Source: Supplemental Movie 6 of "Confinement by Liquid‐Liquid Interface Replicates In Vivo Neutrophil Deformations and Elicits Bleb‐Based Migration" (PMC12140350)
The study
The authors build collagen-coated microchannels of culture media under silicone oil, lower than a cell's diameter, in which the oil-media interface confines cells but can be deformed by them. Cells are loaded in an inlet droplet, with the chemoattractant fMLP in the outlet droplet, and their migration is filmed.

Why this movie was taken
It is part of the work on how cells at the front push on the interface. It shows a human neutrophil-like PLB-985 cell (DMSO-differentiated, no inhibitor mentioned) in a 30 µm wide channel. It is a "pioneer" cell, one of the first to enter the channel and meet the interface; a companion movie shows a "trailing" cell. The cell stably expresses LifeAct-mRuby, which labels F-actin. Single panel, spinning-disc confocal; the false colour appears to show LifeAct intensity (brighter colours for more signal), though the paper gives no colour key. The printed clock runs from 0 to 236 s, about 1 s per frame. Scale bar 10 µm. The direction of migration is not stated for this file.

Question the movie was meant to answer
What kind of protrusions does a pioneer cell make, how do they change over time, and where is F-actin relative to them?

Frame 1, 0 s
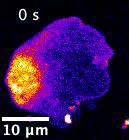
Differentiated PLB-985 cells, like neutrophils, sense fMLP through a G-protein-coupled receptor and polarise. In such cells generally, Rac and Arp2/3 drive branched actin into thin lamellipodia at the front, while RhoA and myosin II contract the cortex at the sides and rear. Contraction also raises internal pressure, which can push membrane off a weak cortex as a bleb: initially actin-poor, then stabilised as a new cortex assembles. A pioneer cell must make room by deforming the oil-media interface, so the movie asks whether it pushes with actin polymerisation, pressure-driven blebs or both.

The cell is already spread to about 22 µm and strongly asymmetric. LifeAct is concentrated in a mass roughly 10 µm long at one end, while the opposite side is a broad, weakly labelled region with a scalloped edge. That mass is probably a contractile rear, but a thicker cell body holding more probe would look similar, and the migration direction is not given. On the dim side, one rounded lobe has only a thin LifeAct rim, as a bleb regaining cortex would; beside it, a small bump carries denser F-actin patches at its base and flank, perhaps local polymerisation or remnants of an older cortex. One frame cannot separate blebs from lamellipodia; the growth sequence should.

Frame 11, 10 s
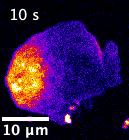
The cell pushes out a new bleb from its weakly labelled side, which favours pressure over actin polymerisation there. Between 0 and 3 s a faint lobe pops about 2.5 µm beyond the thin-rimmed one, close to 1 µm/s. Its tip then nearly stalls while it widens sideways to about 9 µm by 7–8 s, rising alongside the neighbouring edge with a gap between them. It shows no LifeAct-rich leading edge, as a lamellipodium of branched actin would. Probably cytoplasm broke through or detached a weak cortex, then spread sideways where the interface or membrane tension resisted less.

Beside it, the small bump retracts about 2 µm as its F-actin patches condense into a thin band along the edge, brightest near 8 s. This fits local cortical contraction, perhaps feeding the bleb and confining its base, although myosin is unlabelled. My earlier idea of polymerisation driving that bump looks less likely. The LifeAct-rich mass enlarges modestly and stays put.

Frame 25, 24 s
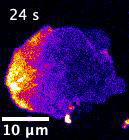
The cell now runs through a blebbing cycle along its weakly labelled side: one bleb matures while others break out beside it. The earlier bleb's finger-like tip shortens by about 1 µm and the gap beside it fills in. From about 17 s LifeAct builds at that tip and thinly along its outer edge, condensing into a patch by 24 s. This looks like cortex reassembling, probably under contraction, and stiffening that stretch of membrane.

Pressure then seems to find weaker sites. A lobe swells on the lower flank around 15–17 s, and by 22 s another pushes about 2 µm outward. Between 22 and 24 s a very dim bleb bursts out about 3 µm next to the F-actin patch, near 2 µm/s in its first second. The old edge persists as a faint line at its base, suggesting that membrane peeled off an intact cortex.

At the opposite end, the LifeAct-rich mass thins into a crescent along the margin while its outer end stays put. A change of shape in one focal plane does not show contraction, so its role as a contractile rear remains a guess.

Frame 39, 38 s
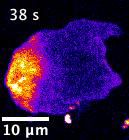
The cell completes one bleb cycle and launches the next from its newly rebuilt edge. The bleb of 22–24 s rounds up, and the old cortical line at its base fades by about 29 s, as if the abandoned cortex were disassembling. LifeAct then returns along the bleb's rim, clearest at 31–33 s, roughly 8–10 s after it burst out.

At 32 s a very dim bleb breaks through on the upper flank. Its tip runs sideways at about 1.5 µm/s until 36 s, then slows, overhanging the neighbouring edge. It again leaves a cortical line that fades by 38 s. The F-actin patch meanwhile spreads into a band along an inward-curving edge, and the small lower lobe gains LifeAct and retracts about 1 µm. Probably this reinforced, contracting edge redirects pressure to weaker cortex.

The LifeAct-rich mass broadens again without its end advancing, so it changes shape without any sign of pulling the cell forward.

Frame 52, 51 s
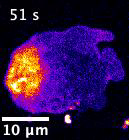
The cell launches its next bleb from the inward-curved, LifeAct-lined edge itself. I suggested this edge was diverting pressure elsewhere, so cortical reinforcement evidently did not protect it. In chemotaxing Dictyostelium, blebs prefer concave edges because membrane tension there helps pull membrane off the cortex (PMC5532237), which may apply here. LifeAct brightens along the edge at 40 s, a faint lobe starts at 41 s, and by 42 s it stands about 2 µm outside. Outward growth then slows while the lobe widens to about 7 µm and its signal rises, probably as cytoplasm thickens it within the focal plane. The old cortical line persists beneath it, clearest at 47 s, and has partly faded by 51 s.

The older blebs are retracting as F-actin returns. The upper one fills with LifeAct and shortens by about 1.5 µm, and the lower one condenses into a patch at the new bleb's base. By 51 s another dim lobe swells on the lower flank.

The LifeAct-rich mass becomes more compact but its outer end stays put, so blebbing reshapes this side with little net displacement.

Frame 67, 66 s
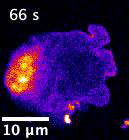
The cell launches another bleb, this time from the cleft between two older ones. By 54 s a dim lobe has filled that gap, while the old cortical edge persists as a brighter line at its base and has largely faded by 58 s. The lobe then swells sideways past the shrinking upper bleb, reaching about 1.5 µm beyond its flank by 58 s. The older bleb's LifeAct condenses into a small patch at the new lobe's neck, probably contracting cortex that pins its base while cytoplasm escapes around it.

After 58 s repair dominates. The middle bleb gains a LifeAct rim and loses about 1 µm of reach by 66 s. The new lobe brightens and rounds as its own rim appears around 64 s, reopening a notch between them. The lower lobe enlarges slightly, with a thin rim.

The LifeAct-rich mass shrinks from its upper and inner sides, but a fixed bright particle outside the cell dims by almost a third at the same time, so much of this is a change of focus. The mass's outer end stays fixed, so the blebs still bring no lasting advance.

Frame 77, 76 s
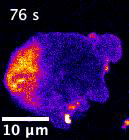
The cell reopens the notch between its two repaired blebs, and both neighbours collapse as pressure escapes there. Nothing shows in the notch at 68 s, but by 69 s a very dim lobe stands over 2 µm outside the old edge, and by 70 s about 3 µm. Its reach then stalls while its signal rises and it rounds up. The old cortical line at its base persists to 71 s and has largely faded by 73–74 s. A thin LifeAct rim is visible by then, about 4–5 s after the burst, sooner than the 8–10 s I noted for an earlier bleb.

The upper bleb shrinks by nearly 2 µm to a small LifeAct patch, while the middle one brightens and pulls back about 1.5 µm into a narrow F-actin-dense spot. Their contraction probably pushed cytoplasm into the new lobe, though actin compaction alone could raise the signal. A smaller lobe also swells on the lower flank.

The LifeAct-rich mass extends along its margin as the particle outside the cell also regains brightness, so returning focus explains at least part of this. Its outer end stays fixed.

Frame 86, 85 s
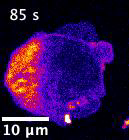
The cell bursts two blebs in succession, the second through its upper flank, where the edge had been smooth. First, a dim lobe fills the notch on the lower side by 78 s. It widens beneath the older bleb, and the old cortical line at its base is mostly lost by 82–84 s.

Meanwhile the bleb of 69 s gains a stronger LifeAct rim and shrinks, slowly until 82 s and then faster, losing nearly 2 µm of reach in all. Its faster collapse coincides with the second burst: a tiny bump at 82 s becomes a dim lobe about 3 µm tall by 84 s. That lobe then spreads rearward along the flank to about 8 µm wide. This timing fits pressure escaping from the older bleb, though contraction of its new cortex could also drive the collapse.

Beneath the new lobe, the old cortex persists as a line and its forward part shifts inward by about 1 µm, as expected if a tense cortex recoiled once the membrane tore free. The LifeAct-rich mass still does not advance.

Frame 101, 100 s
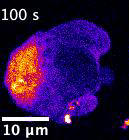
The cell's upper-flank bleb expands again toward the blebbing edge, and a fresh bleb then opens beside it. The lobe first grows about 1.5 µm outward by 90 s. By 92 s a dimmer zone reaches nearly 3 µm sideways over the collapsing older bleb, with a faint arc where the lobe's edge had been. Probably its new, still weak cortex failed on that side, making one bleb grow from another. Growth then nearly stops, and a faint LifeAct rim appears by 98–100 s.

The older bleb condenses into a patch about 1 µm wide by 95 s, then loses most of its LifeAct by 100 s, suggesting that F-actin disassembles once a bleb has collapsed. The LifeAct-lined edge below shifts inward by roughly 1 µm, and at 98 s a tiny bump there becomes a dim lobe about 3 µm long by 100 s, with the old cortex intact at its base. The lower lobe also shrinks and brightens, so pressure from these contracting regions may feed the burst.

The LifeAct-rich mass compacts, but its outer end stays fixed.

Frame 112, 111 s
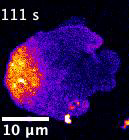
The cell turns the small bleb of 98-100 s into its broad frontmost lobe, while the older blebs on either side contract. By 102 s most of the LifeAct line at the bleb's base is gone, and by 104 s the lobe has widened from about 3 to 8 µm. Its tip moves little after 102 s. The surviving end of the old cortex brightens as a stub at the upper bleb's neck, so the cortex probably tore and recoiled there, although rapid disassembly could also remove the line. A faint rim suggests a cortex returning by 106-111 s.

The upper and lower blebs each lose nearly 2 µm of reach, and LifeAct strengthens at the upper bleb's neck and tip, consistent with contraction feeding the new lobe. Between 109 and 111 s a dim bleb breaks out on the upper flank: membrane moves outward by about 1 µm while the cortical line beneath shifts inward by a similar amount, again fitting detachment from a tense cortex. The LifeAct-rich mass keeps its outer end fixed.

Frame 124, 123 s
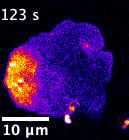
The cell now buries one older bleb inside a new one and replaces another. Between 111 and 113 s the dim upper-flank bleb runs about 4 µm along the edge toward the front, near 2 µm/s, engulfing the small contracted bleb there. The old cortex remains inside as a line, mostly faded by 117 s. Its last LifeAct-rich piece shrinks to a spot that drifts inward by roughly 1 µm, consistent with a contracting remnant. A second lobe then swells just behind, from 117 s.

On the lower side, the older bleb is already retracting when a dim lobe fills the notch ahead of it from 116 s, expanding about 1 µm/s and slowing after 119 s. That order fits contraction feeding the burst. However, its F-actin spot brightens without moving, perhaps anchored to the surface.

The frontmost lobe gains a clearer LifeAct rim and loses about 1.5 µm. With the LifeAct-rich mass's outer end still fixed, the cell widens its blebbing side without advancing.

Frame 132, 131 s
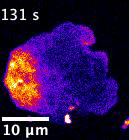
The cell reinflates its young lower bleb, now its furthest-reaching lobe, while the two blebs ahead of it contract. I had that lobe slowing after 119 s, but between 123 and 126 s its edge moves out another 2 µm or so and partly fills the notch beside the middle bleb, then nearly stalls. No bright cortical line is left at its former edge, so probably its new cortex was still too weak to hold pressure. By 131 s its outer margin is brighter, suggesting cortex is returning.

The upper bleb loses nearly 2 µm of reach, and its LifeAct spot lengthens into a band along the retreating edge. The middle bleb pulls back about 1 µm as its rim sharpens. Much of this shrinkage follows the reinflation, so pressure release and cortical contraction may both contribute.

By 130 s the lower F-actin spot has dimmed and a faint lobe swells just behind it. The LifeAct-rich mass widens inward, but its outer end stays fixed.

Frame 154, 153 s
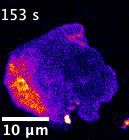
The cell continues its blebbing cycle, with new blebs opening beside or over contracting ones. From 131 to 138 s the upper bleb retreats over 2 µm and its LifeAct condenses into a bright patch, while the middle bleb shrinks, its corner briefly LifeAct-rich. Meanwhile a dim lobe expands nearly 3 µm on the lower side until about 137 s, then stalls. By 138 s another small lobe shows beyond the condensed patch. From 141 to 143 s the membrane above the patch lifts about 2 µm as a very dim bleb, which acquires a LifeAct rim by 149-153 s. This order suggests contraction feeding weaker sites, though myosin is unseen.

Unlike earlier cortical lines, the F-actin beneath this upper bleb survives to 153 s as strands, perhaps because the compacted cortex was denser and disassembles more slowly.

The foremost lobe gains a rim and its underside retracts, but its tip holds. The LifeAct-rich mass dims and narrows toward the lower margin to less than half its bright area, whereas the fixed particle outside the cell loses only about a tenth of its signal, so focal drift probably explains only part of this. Its outer end remains fixed.

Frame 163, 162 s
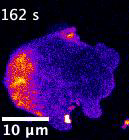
The cell opens a new bleb through the weak shoulder between the upper and foremost lobes, while the F-actin-rich bleb beside it contracts. A tiny bump at 154 s becomes a dim lobe whose tip runs about 3 µm sideways by 158 s, overhanging the foremost lobe, then stalls as its signal rises. That shoulder had only a faint LifeAct rim, and no bright cortical line stays at the lobe's base, so this weak cortex probably failed or dispersed quickly.

The upper bleb loses about 1-2 µm of reach as its F-actin strands draw together into one bright patch. They are therefore being compacted, not just disassembling slowly as I suggested. This contraction may feed the new lobe, but it continues after the lobe stalls. By 162 s a very faint halo beside the patch may mark another bleb starting.

The foremost lobe shrinks slightly, and the lobe behind the lower spot swells. The LifeAct-rich mass recovers along its upper part, so its earlier dimming was not lasting loss; its outer end barely moves.

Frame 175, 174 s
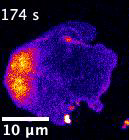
The cell fires two blebs in succession on its upper flank, the second through the newly rebuilt cortex of the first. The faint halo at 162 s was indeed a bleb: by 164 s a dim lobe encloses the F-actin patch and reaches about 2 µm past it toward the front, then stalls. A LifeAct rim forms by 170 s. At 172 s very dim membrane stands outside that rim, and by 174 s it has run about 2 µm further forward, overhanging the shoulder. The rim persists inside as an arc, so membrane probably detached from intact cortex. The buried patch shrinks, dims and drifts inward by nearly 1 µm, as a contracting, disassembling remnant would.

Meanwhile the lower bleb loses nearly 2 µm, and the front edge draws back about 1 µm as a LifeAct band builds there, consistent with contraction supplying pressure. The rear mass's outer end stays fixed.

Two kinds of spot on the lower side never move as membrane retracts around them. The saturated one keeps constant brightness and has a twin outside the cell, so it is probably surface-bound material. The smaller cluster beside it, where I placed F-actin, brightens and dims, so it may be anchored F-actin or fixed debris seen through varying cytoplasm.

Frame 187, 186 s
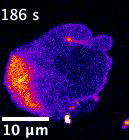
The cell opens another pair of blebs, each in a notch beside older membrane whose cortex is being rebuilt. Very faint membrane appears between the upper and foremost lobes at 178 s and reaches over 3 µm past the upper bleb by 180 s. It then stalls and rounds up, with a faint LifeAct rim by 184-186 s. On the lower side, the small LifeAct-rich bleb shrinks by 1-2 µm to a spot, and a very dim lobe fills the notch behind it from 183 s. The old cortex survives as a line at its base, again pointing to membrane detachment.

The foremost lobe draws back steadily by about 1 µm, mostly after 178 s, so pressure release and cortical contraction may both contribute. The upper bleb's tip retreats similarly as its inner arc fades.

The buried F-actin patch does not vanish, as I implied; it persists, joined to a straight band about 4 µm long. The LifeAct-rich mass merges into one crescent extending along the lower margin, its outer end still fixed.

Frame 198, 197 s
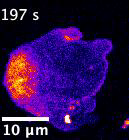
The cell shifts its blebbing to the lower flank while the cortex of its upper bleb is rebuilt and contracts. That bleb loses about 2 µm of reach, fairly steadily, as LifeAct rises along its outer margin and the band inside shortens from about 5 to 3 µm. Here F-actin is drawn together rather than lost, although myosin remains unseen. Its neighbour toward the front sinks by about 1 µm, and the front edge also pulls back slightly.

A very dim lobe appears around the unmoving bright spot on the lower flank by 190 s and reaches about 2 µm outward by 193 s. From 194 s it also runs forward beneath the older lobe, over 3 µm in about 2 s, then stalls by 197 s. The upper retraction began first, so it may have helped raise pressure, but the order alone does not prove it. The bleb of 183 s widens, its basal line fades, and a LifeAct rim appears by 197 s.

Membrane now surrounds the bright spot, strengthening the surface-bound reading. The LifeAct-rich mass withdraws from the lower margin after 192 s, while the particle outside the cell does not dim, so the redistribution is probably real. Its outer end is still fixed.

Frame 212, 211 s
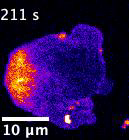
The cell releases pressure through the weakly labelled edge between its upper and front-shoulder blebs. The upper bleb is still retracting at about 0.3 µm/s when a dim lobe appears at 200 s; the lobe stands almost 3 µm outside the old edge by 201 s, then stalls. The old cortical line persists at its base until 204 s and is largely gone by 209 s, as a LifeAct rim forms on the lobe.

The upper bleb loses about 1.5 µm of reach during that burst and compacts into a LifeAct-dense patch, which then drifts rearward by roughly 1 µm. Contraction of its rebuilt cortex thus came first, and pressure release may have quickened the collapse. The shoulder retreats about 2 µm in all, about half of it after 202 s, and ends with a small LifeAct spot, which points to continuing cortical contraction.

Inside the weakly labelled region, a single F-actin spot about 1 µm wide, faint since about 194 s, reaches nearly three times its surroundings at 200-202 s and is gone by 207 s. It stays in place, away from any bleb, so it may be a brief contact with the substrate. By 211 s another dim lobe extends about 2 µm from the lower front edge. The LifeAct-rich mass keeps its outer end fixed, so the cell still does not advance.

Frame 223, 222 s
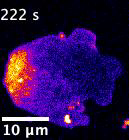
The cell shifts its protrusion back to the front: one bleb finishes expanding and another opens beside it while the flanking blebs contract. The lower-front lobe's tip creeps out under 1 µm, while until about 215 s it spreads roughly 2 µm sideways, then stalls. Between 216 and 218 s the weakly labelled edge next to it gives way. A very dim lobe moves out about 2 µm, near 1 µm/s, then slows to a total of 3-4 µm by 222 s. At 220 s the older lobe has a faint LifeAct rim, part of which shows as an arc within the new lobe and fades by 222 s.

The upper bleb loses about 1.5 µm of reach, mostly after 216 s, as LifeAct builds along its front-facing margin and its neck spot moves inward. That timing fits pressure release, with cortical contraction contributing. The lower bleb retracts over 1 µm, beginning before the burst, so it may have helped supply pressure; myosin remains unseen.

The LifeAct-rich mass narrows from its inner and lower sides, but its outer end stays fixed: the cell lengthens without its rear following.

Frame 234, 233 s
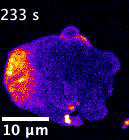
The cell opens blebs on opposite flanks at nearly the same time, so pressure is not escaping at only one weak site. On the lower side, a very dim lobe starts filling the notch behind the older front lobe by 224 s, moves out nearly 2 µm by 226 s, pauses, then expands again between 228 and 231 s. Its new cortex was probably still too weak to hold.

On the upper flank, a dim lobe pops out about 1.5 µm by 226 s, between the LifeAct neck spot and the upper bleb, then rounds up and gains a rim by about 228 s, some 3 s after it opened. The cortical line at its base survives to 233 s. The upper bleb was already retracting before this lobe appeared at 225 s and loses over 1.5 µm in all, while its LifeAct condenses into a bright arc. Contraction of its rebuilt cortex therefore probably came first and pressure release followed; myosin remains unseen.

The foremost lobe gains a faint rim and pulls back slightly. The LifeAct-rich mass's outer end stays fixed.

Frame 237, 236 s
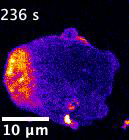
The cell ends the movie still cycling: a bleb opens in the lower notch as blebs beside it and on the upper flank contract. The small LifeAct-rich bleb next to the unmoving bright spot keeps shortening, as it has since before 222 s, and loses another 0.5 µm or so by 236 s. From 235 s very dim membrane fills the notch ahead of it, reaching about 1 µm beyond the front lobe's old lower edge. That edge remains as a faint line, again fitting detachment of membrane from cortex.

The upper-flank lobe shrinks by roughly 0.5 µm as its LifeAct rim sharpens and the line at its base fades, so F-actin is replaced at the new edge while the old cortex is lost.

Over the whole record, this pioneer cell pushes with actin-poor blebs that later acquire F-actin, with no clear lamellipodium. The LifeAct-rich mass stays fixed at the opposite end; its contractile role remains unproven without a myosin label.

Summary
The cell renews one broad margin, presumed to be its front, by repeated blebbing, with roughly 30 bursts in 236 s. Cells in a companion movie bleb likewise on the side facing the interface. Membrane detaches from or breaks through weak cortex, cytoplasm inflates a LifeAct-poor lobe within seconds, and a LifeAct rim then appears as F-actin cortex reassembles. Retraction often follows, with F-actin condensing into patches. The first new bleb appears at 0-3 s. Old cortical lines persist beneath blebs at 22-24, 33-36 and 69-71 s, then fade. Later blebs open in notches, over contracting blebs (111-113 s) or through rebuilt cortex (172-174 s), and several run sideways along the edge (32-36, 91-93, 194-196 s). Activity moves between front and flanks: lower flank at 190-197 s, upper flank at 200-201 s, front at 210-222 s, both flanks at 224-226 s, and a lower notch at 235 s. A LifeAct-rich mass changes shape at the opposite end, partly with focus near 55-75 s, but its outer margin moves less than 0.5 µm. Protrusion and retraction therefore nearly cancel, and the cell hardly advances. Pressure from actomyosin contraction probably powers the cycle, although neither pressure nor myosin is measured.

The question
This pioneer cell makes rounded blebs, with no clear lamellipodium. Outward growth is typically about 1 µm/s over two seconds, faster at onset or along the edge (about 2 µm/s). Each lobe then stalls, acquires a thin F-actin rim after roughly 3-10 s, and often shrinks or is overtaken by another. Fresh lobes carry about as little LifeAct as the neighbouring dim cytoplasm. F-actin remains at their base as the old cortical line (22-24, 69-71, 183-186 s), then appears at the new edge (31-33, 73-74, 228-236 s). It also concentrates in retracting blebs, their necks and the opposite end of the cell. The movie answers clearly for protrusion type and timing in this cell, and partly for F-actin location, because one focal plane could miss thin actin structures. It cannot show how blebs deform the interface or how trailing cells differ.

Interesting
1. New blebs often open beside shrinking ones (82-84, 200-201, 216-218 s). Several neighbours shrink slowly first and faster once the burst comes, so shared pressure may couple them, with moderate confidence. Geometry may also choose the site: onsets lie at slightly more concave edges than the front margin as a whole, and concave edges favour blebbing in Dictyostelium (PMC5532237). Laser-ablating one bleb's cortex while tracking its neighbours' volumes would test coupling; blocking myosin II would test contraction's role.

2. Old cortex has different fates. Basal lines usually fade within roughly 4-9 s, but the upper-flank F-actin persists as a patch, strands, a band and finally a neck spot from about 138 to 230 s. The persistence is clear; greater filament density or crosslinking is a guess. Photobleaching LifeAct and imaging myosin or α-actinin could distinguish slow turnover from compaction.

3. Vigorous blebbing brings almost no advance. Confined neutrophil-like cells lacking the WAVE complex migrate with blebs that run back and forth along a front marked by active Rac (PMC6805013), so blebbing alone need not stall a cell. Poor force transmission to the walls, an anchored rear or an interface that resists deformation could each explain it here; confidence in any one is low. Traction imaging, integrin blockade, a Rac sensor and simultaneous imaging of the interface would separate them.

